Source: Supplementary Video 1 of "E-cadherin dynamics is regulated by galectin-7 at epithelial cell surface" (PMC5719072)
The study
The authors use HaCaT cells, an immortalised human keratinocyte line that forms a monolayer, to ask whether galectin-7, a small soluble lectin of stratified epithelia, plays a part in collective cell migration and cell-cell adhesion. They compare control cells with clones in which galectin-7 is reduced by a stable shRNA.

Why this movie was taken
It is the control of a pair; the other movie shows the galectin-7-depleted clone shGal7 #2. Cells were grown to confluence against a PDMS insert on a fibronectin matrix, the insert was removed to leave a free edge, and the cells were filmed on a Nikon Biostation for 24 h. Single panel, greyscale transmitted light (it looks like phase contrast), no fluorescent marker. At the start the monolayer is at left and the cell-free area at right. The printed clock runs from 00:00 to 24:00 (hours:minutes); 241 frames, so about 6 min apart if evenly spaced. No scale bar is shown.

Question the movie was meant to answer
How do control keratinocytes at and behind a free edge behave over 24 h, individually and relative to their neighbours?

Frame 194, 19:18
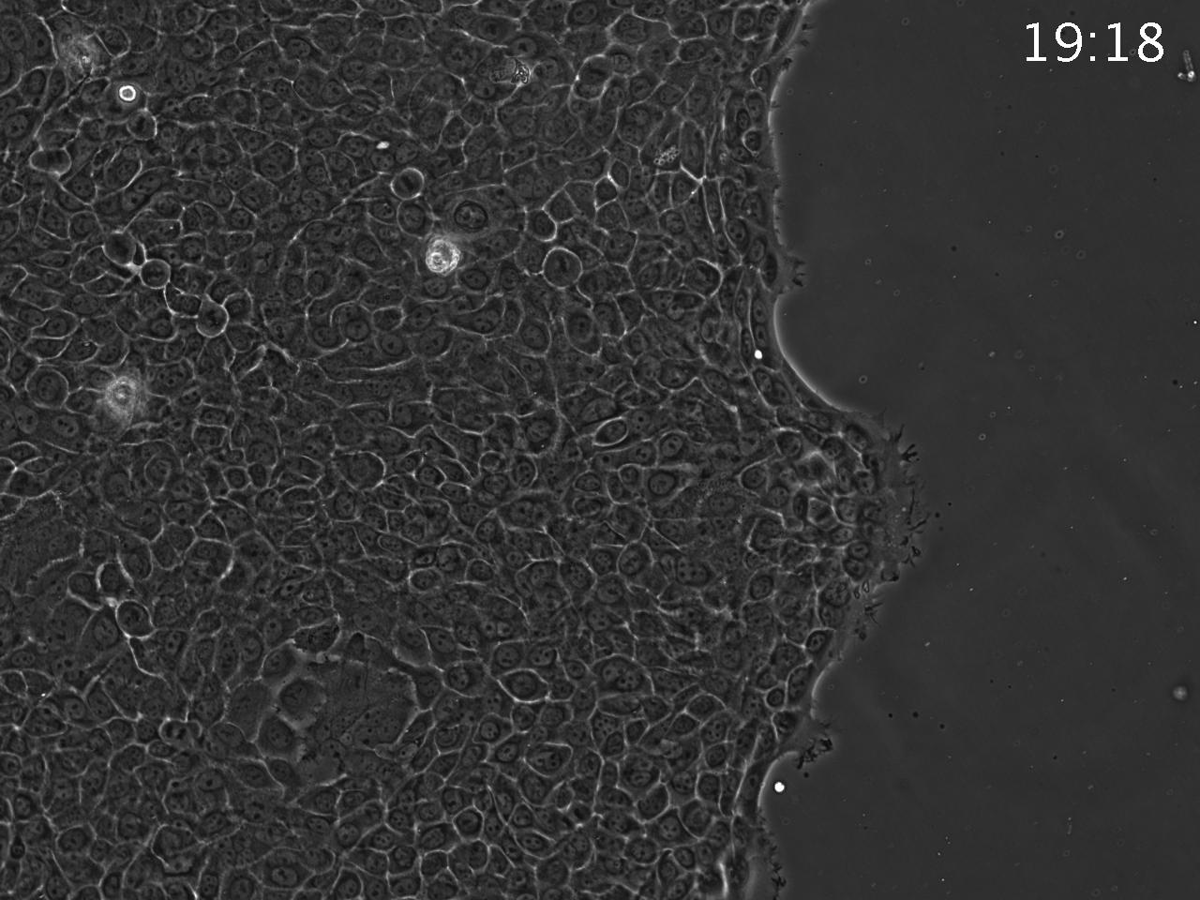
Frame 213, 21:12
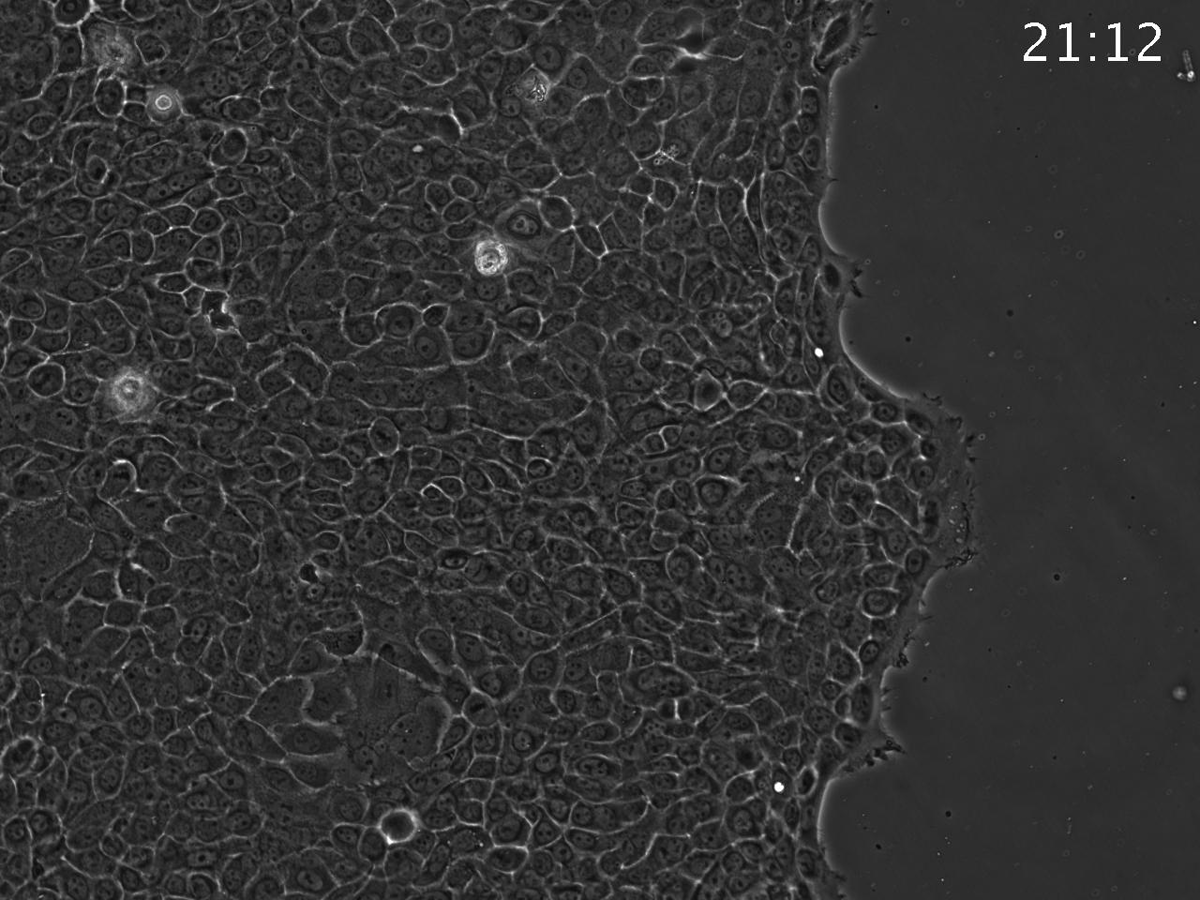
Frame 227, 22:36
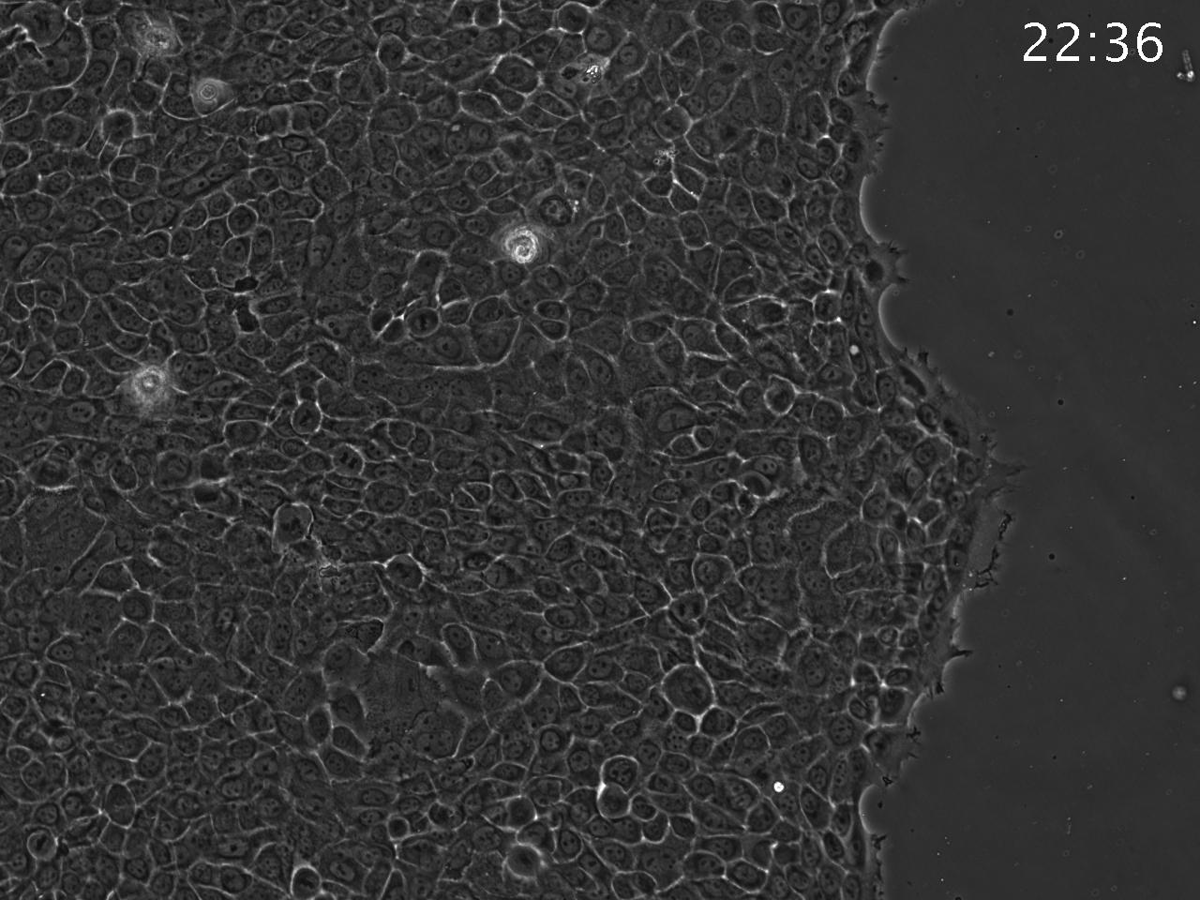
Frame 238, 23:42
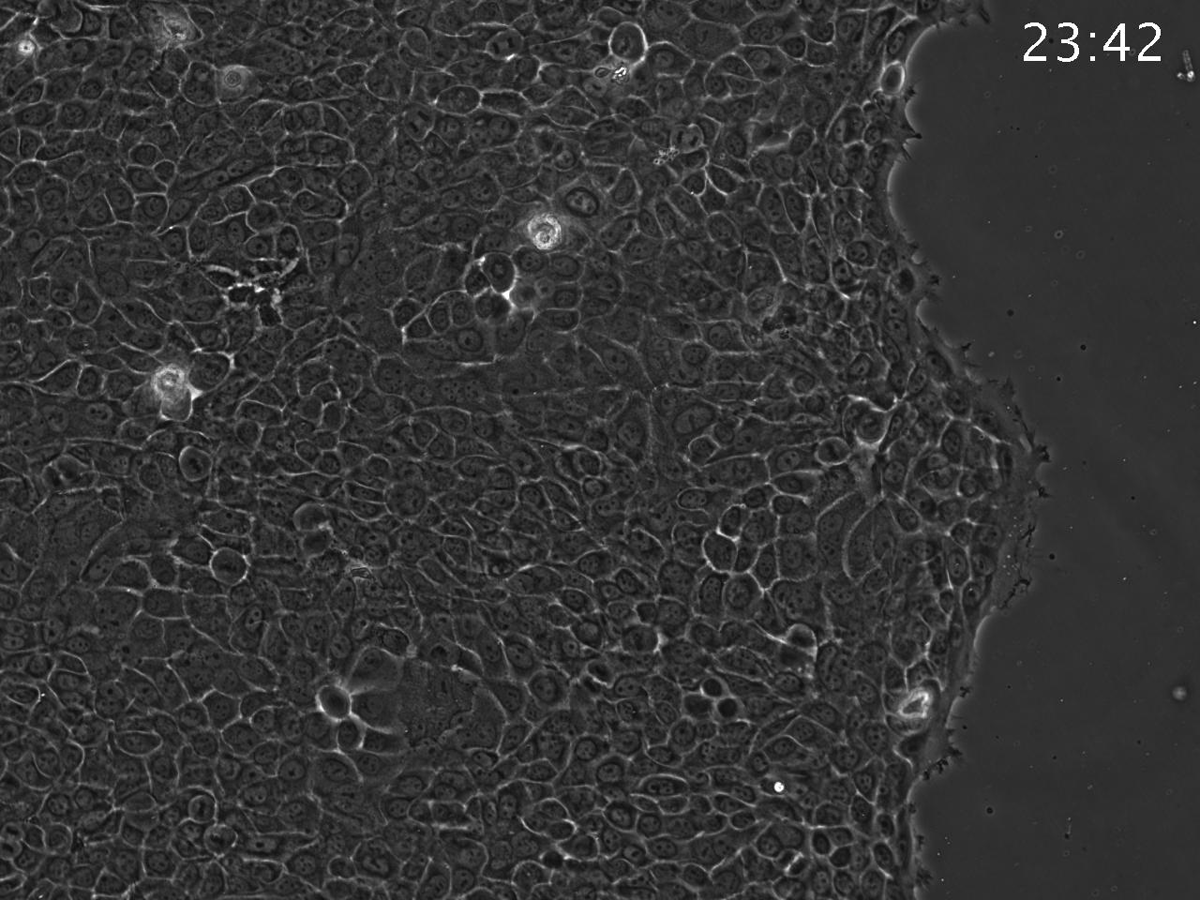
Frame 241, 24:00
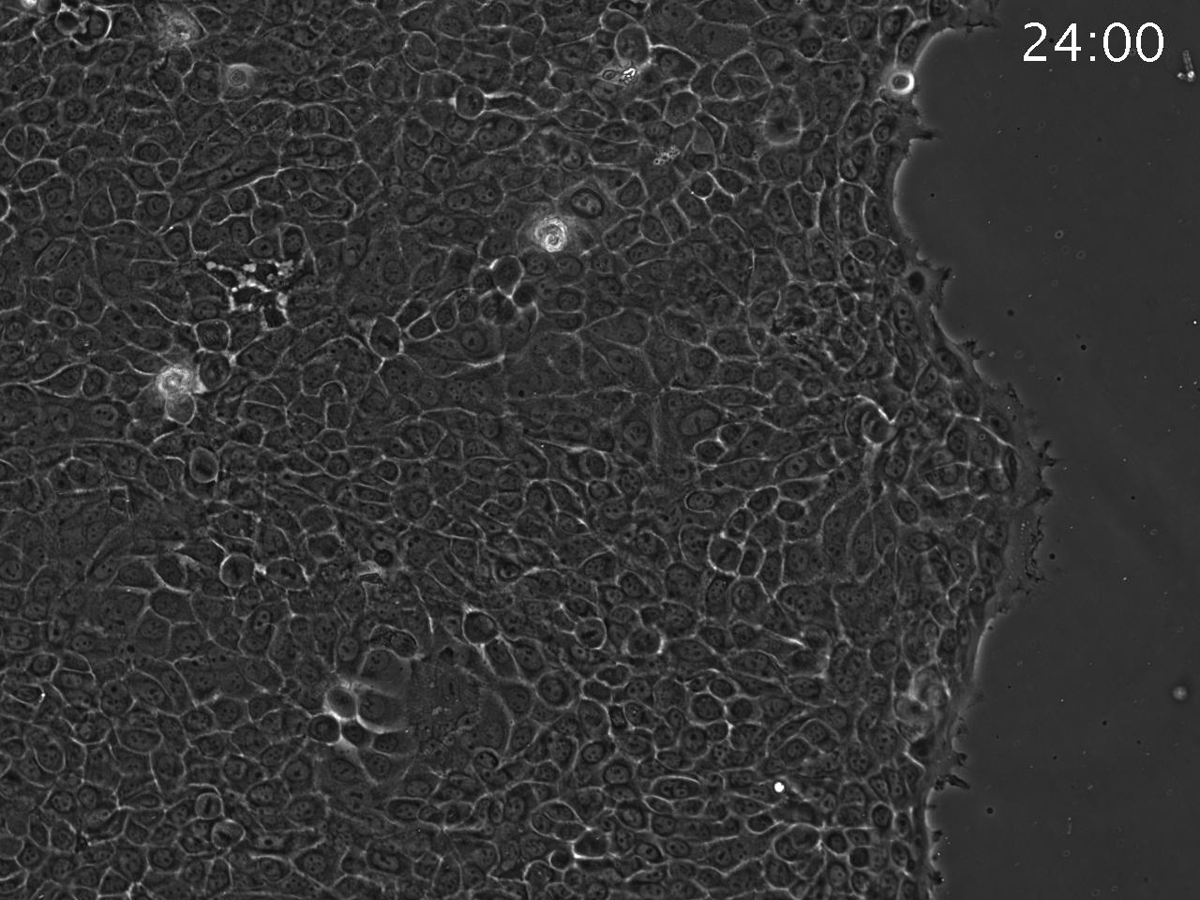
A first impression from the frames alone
A cell rounded as if for mitosis may die instead of dividing, founding the persistent dark remnant. Seen: in the close-ups a conspicuous round cell at this site at 19:12, 19:18 and 19:48 keeps nearly the same position relative to the bright haloed body. At that same relative position a small, dark, bright-rimmed cell is present at 20:30, then the star-shaped remnant at 21:12. The local sheet barely moves then, so they may be one cell; no daughter pair is evident on the sheets. Earlier notes report a cell midway back rounding from 18:54 with a bar by 19:18, but whether it is this cell is unverified. Known: prolonged mitosis can end in death. Inference: this would be death in or just after a failed mitosis, linking the division and death the notes treat separately.

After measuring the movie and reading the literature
One skin cell dies while trying to divide
Followed frame by frame, one control skin cell rounds up like its dividing neighbours and shows a bar-like dark clump, but about 50 minutes later it shrinks and dies without splitting, leaving a dark remnant that lasts to the end of the film.

Nothing in this film labels DNA or caspase, so the key test of mitotic death cannot be run; the claim rests on shape, timing and fate in phase contrast, in one cell.

The question was whether one round cell became one particular corpse. It did. Between frames 191 and 193 a flat cell rounds up. Until frame 200 it keeps the radius and bright rim of the dividing cells beside it. Between frames 200 and 201 it loses about 41% of its area and turns refractile; by 205-206 it is a dark dented body, by 210-213 a star-shaped remnant, whose core is followed to frame 241. No daughters appear.

Was it in mitosis? Its darkest interior region is bar-like for six frames running. In 15 round interphase cells that never lasted two frames, and dividing neighbours with plates reach similar or higher values. This corrected my first impression that no plate formed. The measure misses some true divisions, and its threshold was chosen after seeing the data. The bar is ragged, its angle drifts, and the interior darkens before collapse, so an already dying cell is not excluded.

The main rival is an interphase cell that rounds as it dies. The shGal7 movie has two that round and lyse within about six frames and one that darkens directly into a similar remnant. None shows a sustained bar. I put death in mitosis at about 88%.

Two parts of the first reading fail. Mitosis was not prolonged: about 50 min from rounding to collapse, against roughly 36-78 min from rounding to anaphase in about 20 dividing cells. Two shGal7 cells stayed round for about four hours and still divided or flattened. And the cell noted earlier with a bar at 19:18 fits a neighbour that divided. The cause of death is untested.

It is uncommon here: 1 clear case among about 65 detected rounding cells, by unblinded eye count with an incomplete detector, and none clear in the other movie. A second round cell that burst has no bar and is not counted.

The site later holds more deaths: a dark body next door at frame 214 and blebbing outlines from frame 235. Spread is possible but one site cannot show it.

The paper does not report or plot division or death. Death in mitosis is well known, including in cisplatin-treated HaCaT and in keratinocytes lacking CDC20. What remains is one untreated example: real, well traced, modest in interest.

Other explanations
1. Interphase cell that rounded because it was already dying: about 9%. For: in the shGal7 movie one binucleate cell (f219-225) and one other (f75-81) round and lyse within about 6 frames, and a third darkens straight from interphase at f152-153 into a similar dark remnant, so a dark remnant does not prove mitosis. Against: those three show no sustained bar (longest values isolated).
2. Missed division, with a neighbour becoming the remnant: under 2%. Continuous position, no daughters.
3. Live extrusion out of focus: about 2%. Ring at f201-203 fits rising, but debris stays in the sheet to f241.
4. Imaging artefact: under 1%.
5. Death caused by a prolonged mitosis: not supported on timing.

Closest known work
- Nearest: PMC5029634 (opened in part). Single-cell fates after cisplatin in UM-SCC-38 and HaCaT, with death in mitosis as one class. Same: death in mitosis in HaCaT seen live. Differs: drug-treated; UM-SCC-38 cells dying in mitosis had spent 126 min there on average, against about 50 min here, untreated.
- PMC7370216 (opened in part): keratinocytes held in metaphase by CDC20 loss undergo apoptosis. Differs: forced, sustained arrest.
- PMC10764939 (opened in part): BCL-XL and BCL2 restrain apoptosis in the unperturbed cycle and in mitotic arrest. Differs: gene depletion, nocodazole.
- Abstracts only: PMC5278668, PMC6120658 (timers in prolonged arrest); PMC3780540 (apoptosis-induced death at a distance).
Left as new: one untreated example within normal mitotic time in a migrating sheet, which is a new case rather than a new kind.

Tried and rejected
- My first reading that no plate forms: rejected by checks.
- Ring detector: first run timed out; rerun misses some metaphases (control at f207), so the census of about 64 divisions and 1 clear death is an unblinded eye count of detected cells, not a rate.
- Second candidate in the main movie, f98-111: rounds and bursts into a bright granular body, but no bar is measured (ratio 1.3-1.7); not counted.
- Edge cell f230-241 at (876,704): refractile, then in two pieces; fate unclear.
- Smaller haloed body: enters near the left edge about f135, origin not seen.
- shGal7 cells round f18-59 and f22-58: expected deaths, but they flatten or divide.
- Dark-blob detection of deaths: too many hits.

